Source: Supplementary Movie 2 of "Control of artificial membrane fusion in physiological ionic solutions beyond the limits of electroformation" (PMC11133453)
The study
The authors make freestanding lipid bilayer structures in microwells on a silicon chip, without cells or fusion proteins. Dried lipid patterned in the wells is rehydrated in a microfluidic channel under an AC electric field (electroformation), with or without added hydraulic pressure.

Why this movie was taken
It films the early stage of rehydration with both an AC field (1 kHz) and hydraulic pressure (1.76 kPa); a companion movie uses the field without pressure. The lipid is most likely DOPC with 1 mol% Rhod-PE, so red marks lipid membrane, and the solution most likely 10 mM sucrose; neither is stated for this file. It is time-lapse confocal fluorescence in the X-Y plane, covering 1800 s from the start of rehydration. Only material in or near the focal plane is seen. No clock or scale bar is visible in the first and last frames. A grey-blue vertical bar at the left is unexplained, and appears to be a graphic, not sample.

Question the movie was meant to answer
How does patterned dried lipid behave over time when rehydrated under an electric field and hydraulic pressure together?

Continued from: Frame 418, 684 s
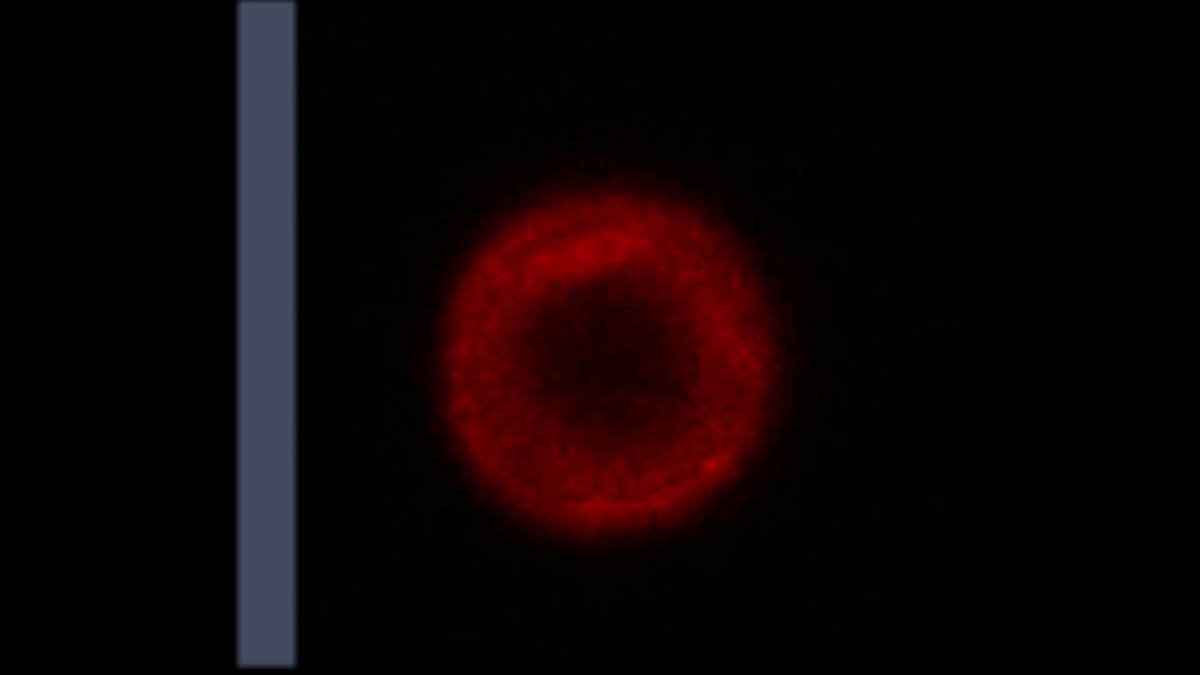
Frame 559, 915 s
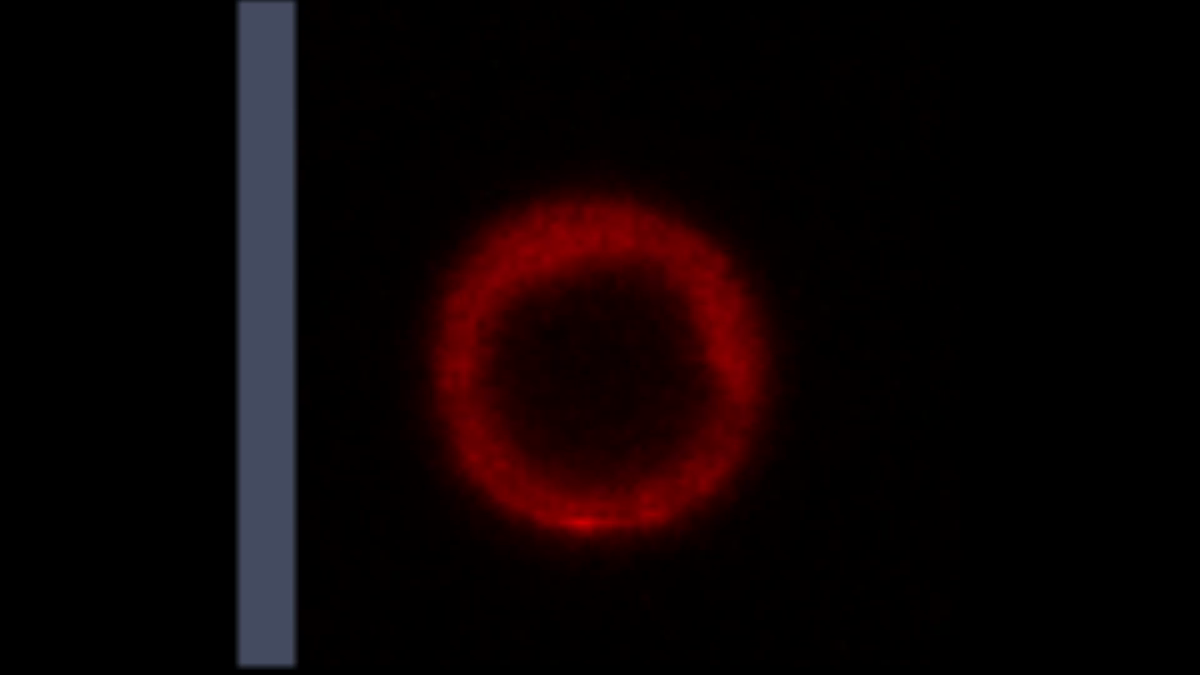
The lipid wall probably stays attached around the well, while the imaged plane first moves to where the wall is steeper and then drifts slowly back toward its inward slope. From 684 to 744 s the dark centre widens in a few abrupt steps, near 714 and 734-744 s, and the Rhod-PE band thins to its narrowest in this interval, losing most of the inner streak. From about 754 to 915 s the trend reverses slowly: the band thickens inward, most clearly on the upper side, and the dark centre loses about a tenth of its diameter. The outer edge hardly moves, and the whole ring continues to shift sideways, which looks like drift of the chip or stage.

This slow inward thickening resembles that from 103 to 285 s. Renewed hydration could feed lipid into the wall, but a sudden thinning followed by slow thickening is hard to get from steady swelling and is what refocusing and slow focal drift would give. Where the opening returns to the width it had near 103 s, the peak and total signal are about a tenth lower, so some bleaching or lipid loss may have occurred. A short bright arc recurs at the lower margin, perhaps stacked lipid held there. No rupture or detached vesicle is visible, although the dark centre cannot show whether membrane spans the well at another height.

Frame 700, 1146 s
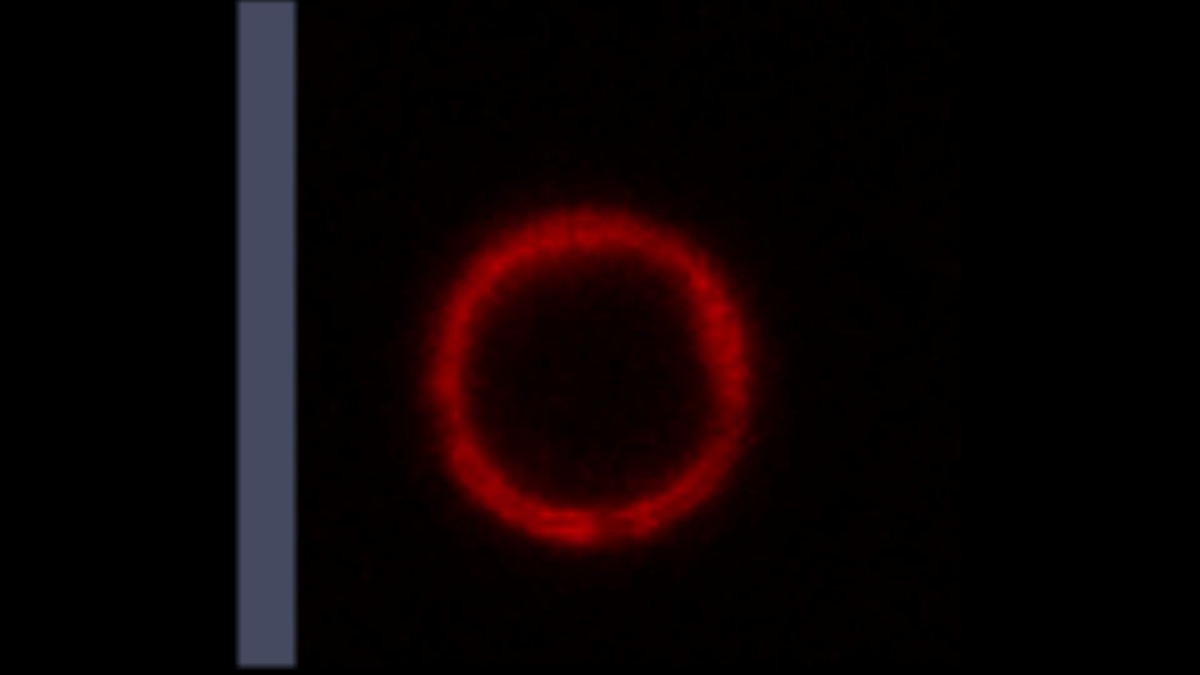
The lipid wall is probably being returned repeatedly to a height where it stands steep, then drifting away again. Its Rhod-PE band narrows and brightens abruptly by 934 s, again in two steps by 1036 s, and once more by 1105 s, each time within one or two exposures. Between these steps it slowly broadens and dims. Over the whole interval the band loses roughly a third of its width and the dark centre widens by 15-20%, but nearly all of that change comes in the steps.

A bulge rising steadily under field and pressure should narrow the band gradually, not slowly broaden it and then sharpen it in seconds. Focus drift corrected by refocusing explains the course most easily; a membrane that slowly sags and suddenly lifts could do the same. This weakens the renewed hydration I offered for 754-915 s.

The outer edge draws in by only about 1%, so lipid still appears held near the well margin. The flattened side stays thicker, and the lower arc intermittently splits into two parallel lines, perhaps separated lamellae, although their separation is near the noise. The ring is still too wide to identify a single bilayer, and no vesicle detaches.

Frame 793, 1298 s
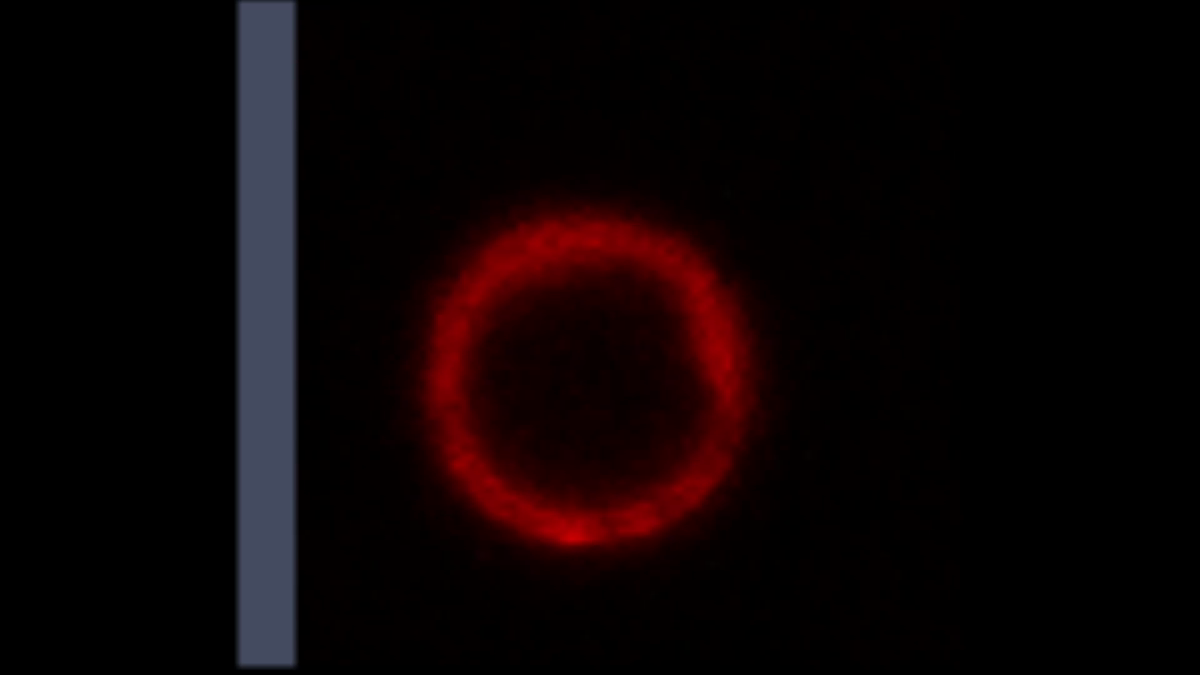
The lipid wall remains a closed ring at the well margin, but its section drifts twice toward a broader, softer band. The Rhod-PE band widens slowly from 1146 to 1216 s, sharpens within one exposure by 1226 s, and widens slowly again to 1298 s, ending about a fifth broader and somewhat dimmer than it began. The outer edge hardly moves and the centre stays dark.

The broadening is too regular to be noise: it creeps in one direction for a minute or more and is then undone within about 10 s. Slow drift of focus or membrane height, with a correction, explains this better than water entering and leaving the stack, and it gives no support to a bulge steadily steepening under field and pressure.

The flattened side stays thicker, as a persistent fold or local excess of lamellae would. The paired lines in the lower arc recur at the same place until about 1272 s, so they are less likely to be noise than I suggested, but they blur together by 1298 s and cannot be confirmed as separated lamellae. No rupture or detached vesicle is visible.

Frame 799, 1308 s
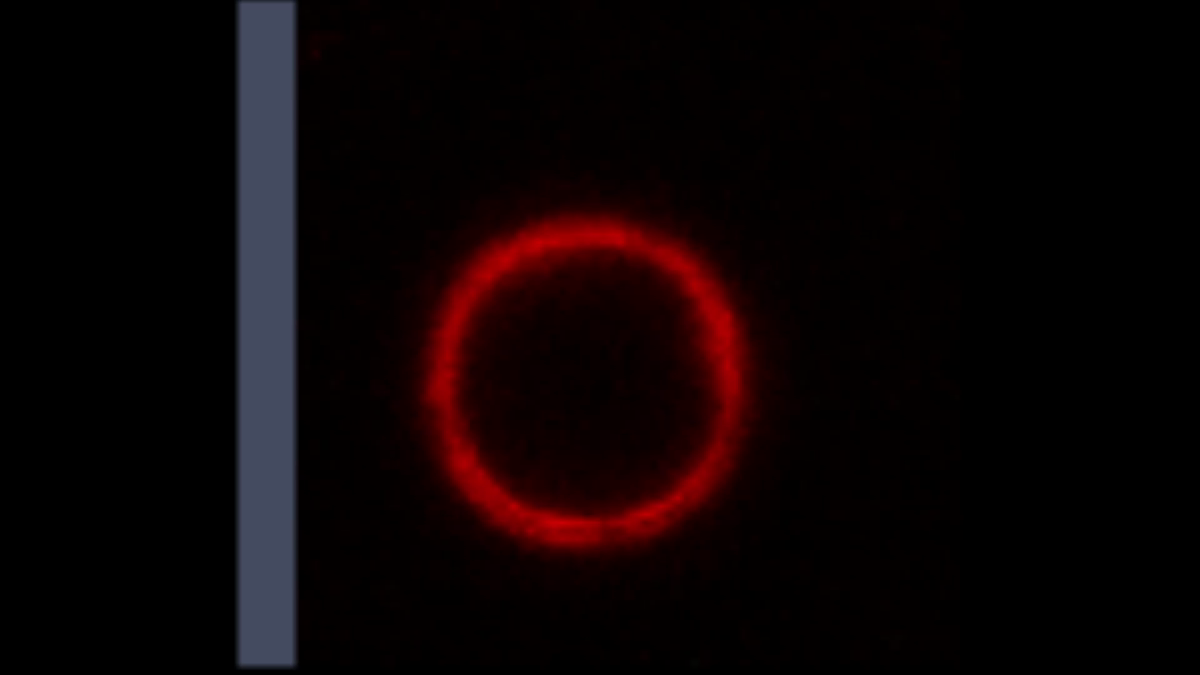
The lipid wall is now probably cut where it stands steeper or lies nearer focus, because within one exposure interval the Rhod-PE band narrows by roughly a third and its peak brightens by about a fifth around the whole well margin. The dark centre widens by about a tenth and the outer haze draws in, so the band sharpens from both edges. Its total signal falls by only a few percent, so the lipid signal is mainly gathered into a narrower band. Real thinning would require lipid to leave all sides at once within about 10 s, with none seen departing. A small refocus, or a slight vertical shift of the membrane under pressure, explains this more easily, and the ring again resembles its narrow states near 1036 and 1105 s, only sharper.

The flattened side thins too and its inner edge becomes rounder, so the extra thickness I attributed to a fold or local excess of lamellae was probably at least partly sloping or defocused membrane. A faint doubling returns in the lower arc, consistent with layered lipid there but not proof of it. The ring stays closed, with no rupture or detached vesicle.

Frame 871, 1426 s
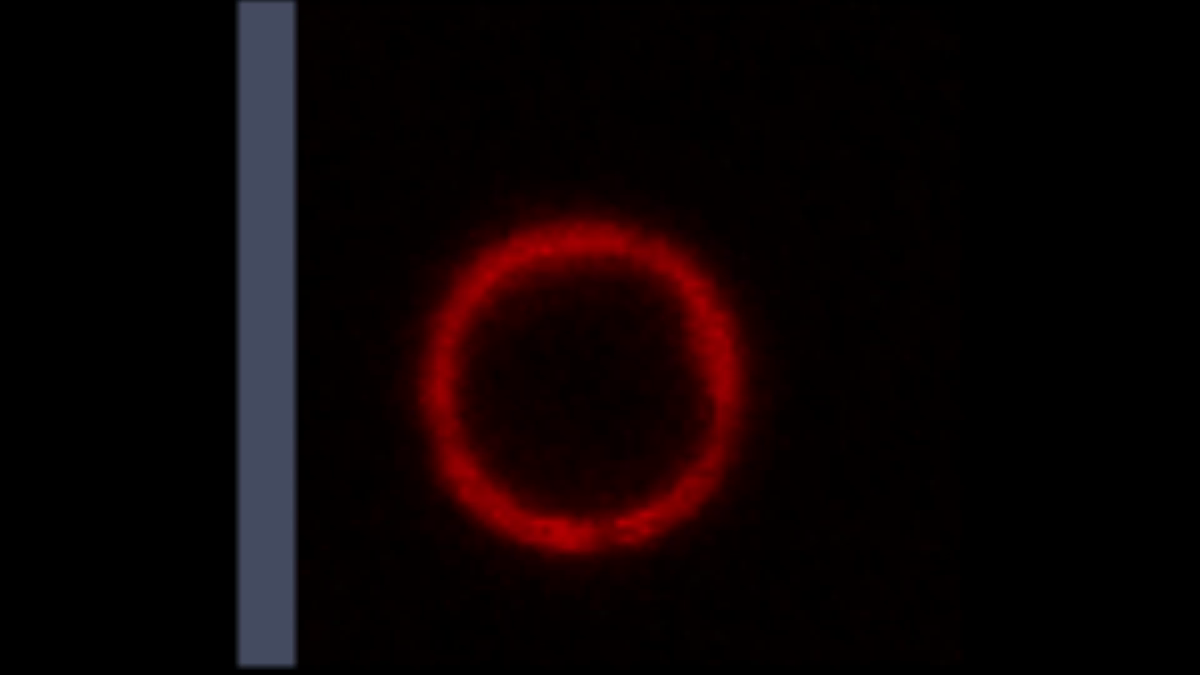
The lipid wall is probably drifting slowly through the imaged plane again rather than gaining lipid. Its Rhod-PE band broadens and dims gradually from 1308 to 1407 s, mostly inward, then narrows and brightens partway by 1426 s. A stack taking up water should not thin again within about 20 s, so this cycle fits small changes in focus or membrane height, and whether pressure or the field moves the membrane remains unresolved. The outer edge stays close to the well margin, apart from a slight shift of the ring at the end.

The flattened side thickens again as the band broadens, which suggests that an inward-sloping membrane persists there and comes in and out of view. The paired lines in the lower arc stay sharp while the rest softens, so they may be a scan-line effect, which weakens my reading of separated lamellae. By 1426 s they give way to a patchy arc with a faint dim notch, too weak to call a break. No vesicle detaches.

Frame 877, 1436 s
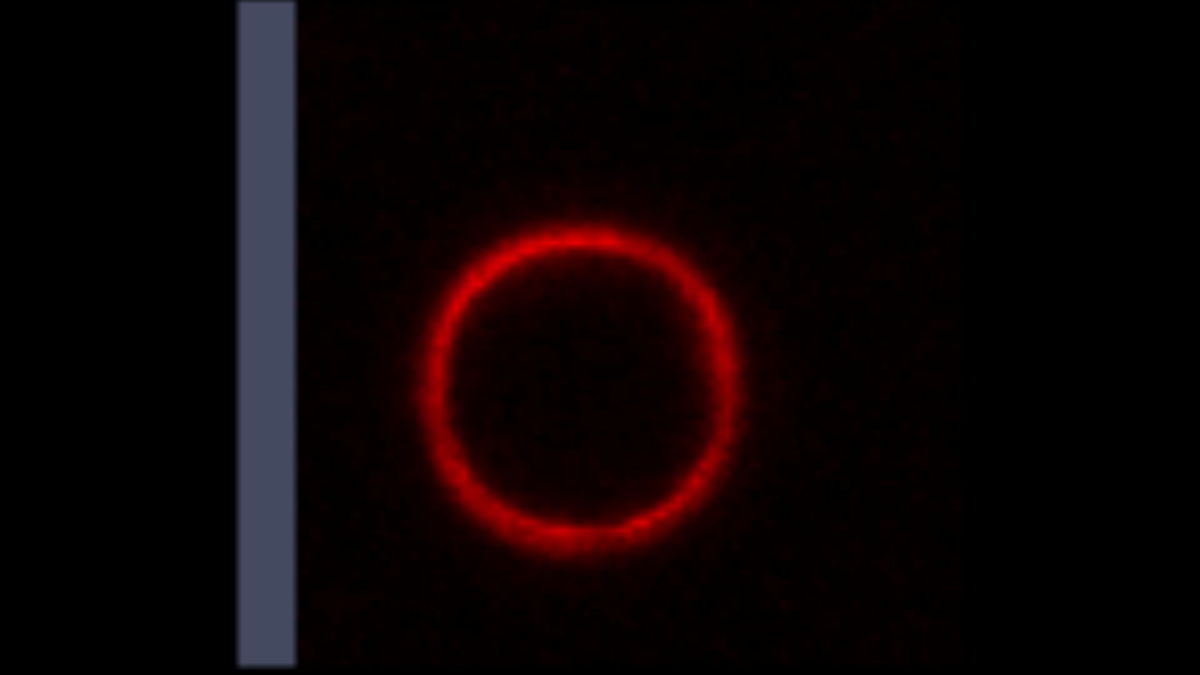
The lipid wall is probably unchanged itself, but is now cut where it stands steeper or lies nearer focus. Between 1428 and 1434 s the Rhod-PE band narrows by roughly a third and brightens around the whole margin, then holds to 1436 s, while the ring's diameter barely changes. This repeats the sharpening near 1308 s: slow broadening, then a correction within seconds. That pattern suits gradual drift of focus or membrane height followed by manual refocusing. A bulge that slowly fills and suddenly relaxes under pressure could do the same, but no lipid is seen leaving.

The lower arc is now continuous, so its dim notch was not a lasting break, and the paired lines are gone, further weakening my reading of separated lamellae. The flattened side thins again, so much of the band's earlier width was probably slope or blur, not stacked lipid. The lower left keeps a soft outer haze, perhaps because the wall slopes there. Bilayers still cannot be counted, and no vesicle detaches.

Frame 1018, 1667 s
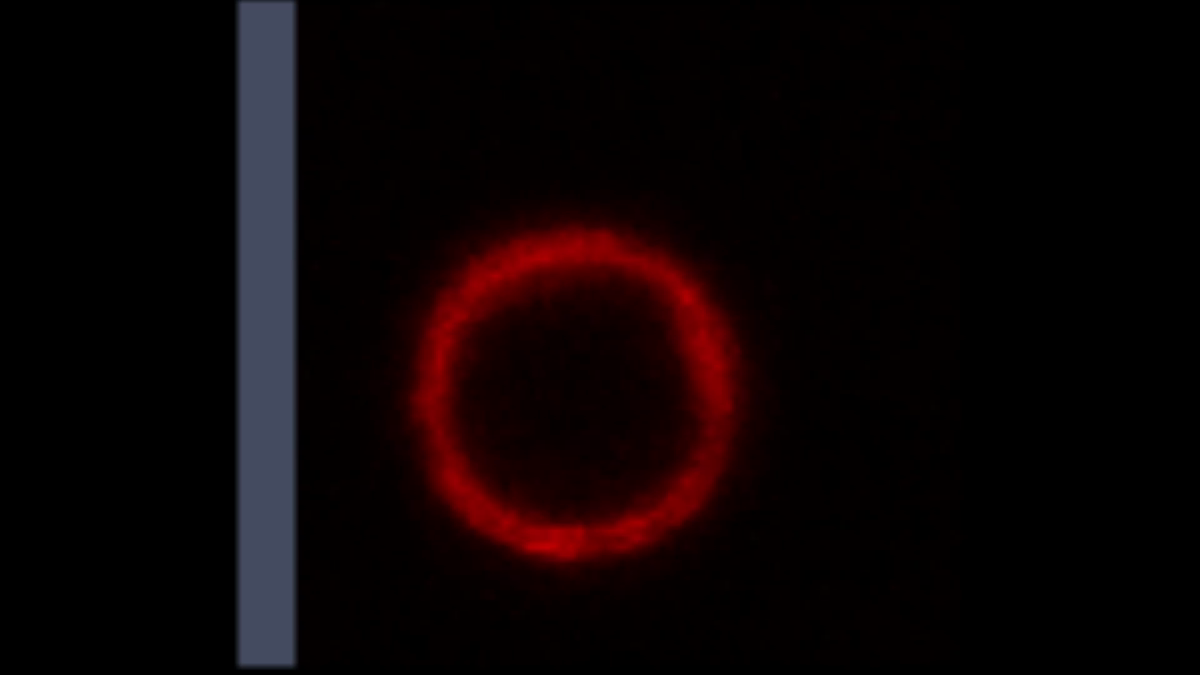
The lipid wall is probably slipping out of its steep, sharply cut position again, through a slow change in focus or membrane height rather than through uptake of lipid or water. The Rhod-PE band stays narrow and bright until about 1551 s, then widens by roughly half and dims by 1667 s. Most of the spread is inward, while the outer edge stays at the well margin. This is the fourth such broadening since 1146 s, and the earlier ones reversed within seconds with the signal recovering, so bleaching is unlikely to explain much of the dimming.

The flattened side thickens in the same place as before, and the inner edge along the upper left also straightens, leaving a slightly angular opening. The returning facet suggests a fixed inward slope or fold in the membrane that appears only at certain heights. Uneven swelling driven by pressure or the field could look similar, and only a recovery or a vertical section would distinguish them. The ring stays closed and no vesicle detaches.

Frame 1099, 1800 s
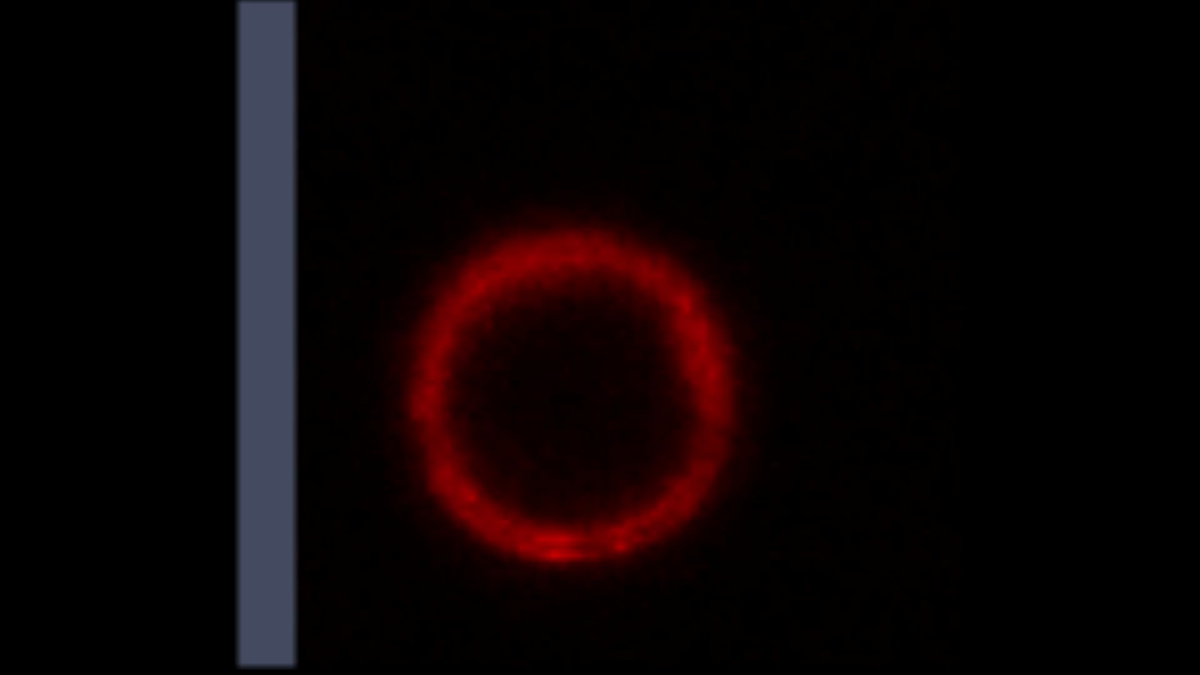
The lipid wall ends the movie as a closed ring held at the well margin, after one more probable drift and partial correction in focus or membrane height. The Rhod-PE band broadens until 1711 s, mainly along the upper inner edge. By 1734 s it is narrower and brighter with a rounder opening, then it widens and dims again to 1800 s. This is the partial recovery my last note lacked, and it argues against uneven swelling there, since a hydrating stack should not thin within about 23 s. The facet fades at the recovery and returns in the same place, as a fixed inward slope or fold would. The horizontal paired lines in the lower arc also return, still unexplained.

No rupture or detached vesicle is visible in this plane. Lipid therefore remains at the well margin to 1800 s. A dome was outlined only in the faint view near 93 s, so whether it still spans the well at the end, or has grown taller, would need a later vertical section, and what pressure adds needs the field-only comparison.

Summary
Water reaching dried phospholipid hydrates the headgroups and separates the lamellae. In other electroformation work, AC electro-osmotic flow is widely taken as the main drive for swelling (PMC6190065); pure lipid bilayers rupture at about 2-4% area strain (PMC8564416), so large growth must draw lipid from the stack. Here nothing is recorded for about 90 s. A faint, apparently vertical view near 93 s then outlines a hollow dome, and from 101 s the lipid is a closed ring whose diameter matches that dome, so it is probably a section of its wall. The band spreads inward to 384 s, signal fills the centre by 526 s, and the pattern reverses between two exposures at 534 and 544 s. A broad, faceted ring has returned by 684 s. After that the ring repeatedly broadens over minutes and sharpens within seconds, near 714-744, 934, 1036, 1105, 1226, 1308, 1436 and 1727 s, and is sharpest near 1436-1500 s. Outer diameter stays within about 4%. This sawtooth suits slow drift in focus or membrane height with repeated refocusing, better than water entering and leaving a stack. No rupture or detached vesicle was seen.

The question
The movie answers it partly. Under field and pressure, lipid appears from its first clear image as one hollow, probably multilayered swell held at the well margin, and it persists to 1800 s without visible rupture, budding or lateral growth. In the field-only movie the well instead holds several compartments, divided by bright straight walls that rearrange and are still present at 1800 s. The authors' legends describe several swells fusing slowly there, and here an immediate fusion into one multilayer swell that was missed outside the focal plane. The contrast fits pressure speeding fusion, but it is one well each, and the fusion itself is not shown. Later growth in height cannot be read, because the refocusing-like steps are mixed with any real membrane change. One plane cannot establish closure or bilayer number.

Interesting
1. An inward facet with a straight streak recurs on one side (384, 544 and 684 s), is nearly absent at 1308 and 1436 s, and partly returns near 1711 s. It resembles a short piece of the straight walls between swells in the field-only movie, so it may be a remnant of incomplete fusion; a fold or unpeeled lamellae are alternatives. Moderately sure it is structural. Test with repeated z-stacks from the moment of rehydration, and intensity calibrated against a single bilayer.

2. The whole ring shifts by about a fifth of its diameter between 384 and 1800 s while keeping its size. The field-only movie drifts by a similar distance, in a somewhat different direction, and also has abrupt image changes, so pressure is not needed for either; chip or stage drift is likeliest. Fairly sure. Test by imaging the well edge in reflection simultaneously, with focus locked to the chip.

3. Signal fills the centre from about 403 to 534 s and again by 564 s. With the outline at 93 s, this is most simply the dome's crown, but the rim that remains at full diameter is unexplained, and out-of-focus light is possible. Moderate to low confidence. Test with vertical sections and a soluble dye added outside: exclusion would support a sealed compartment.

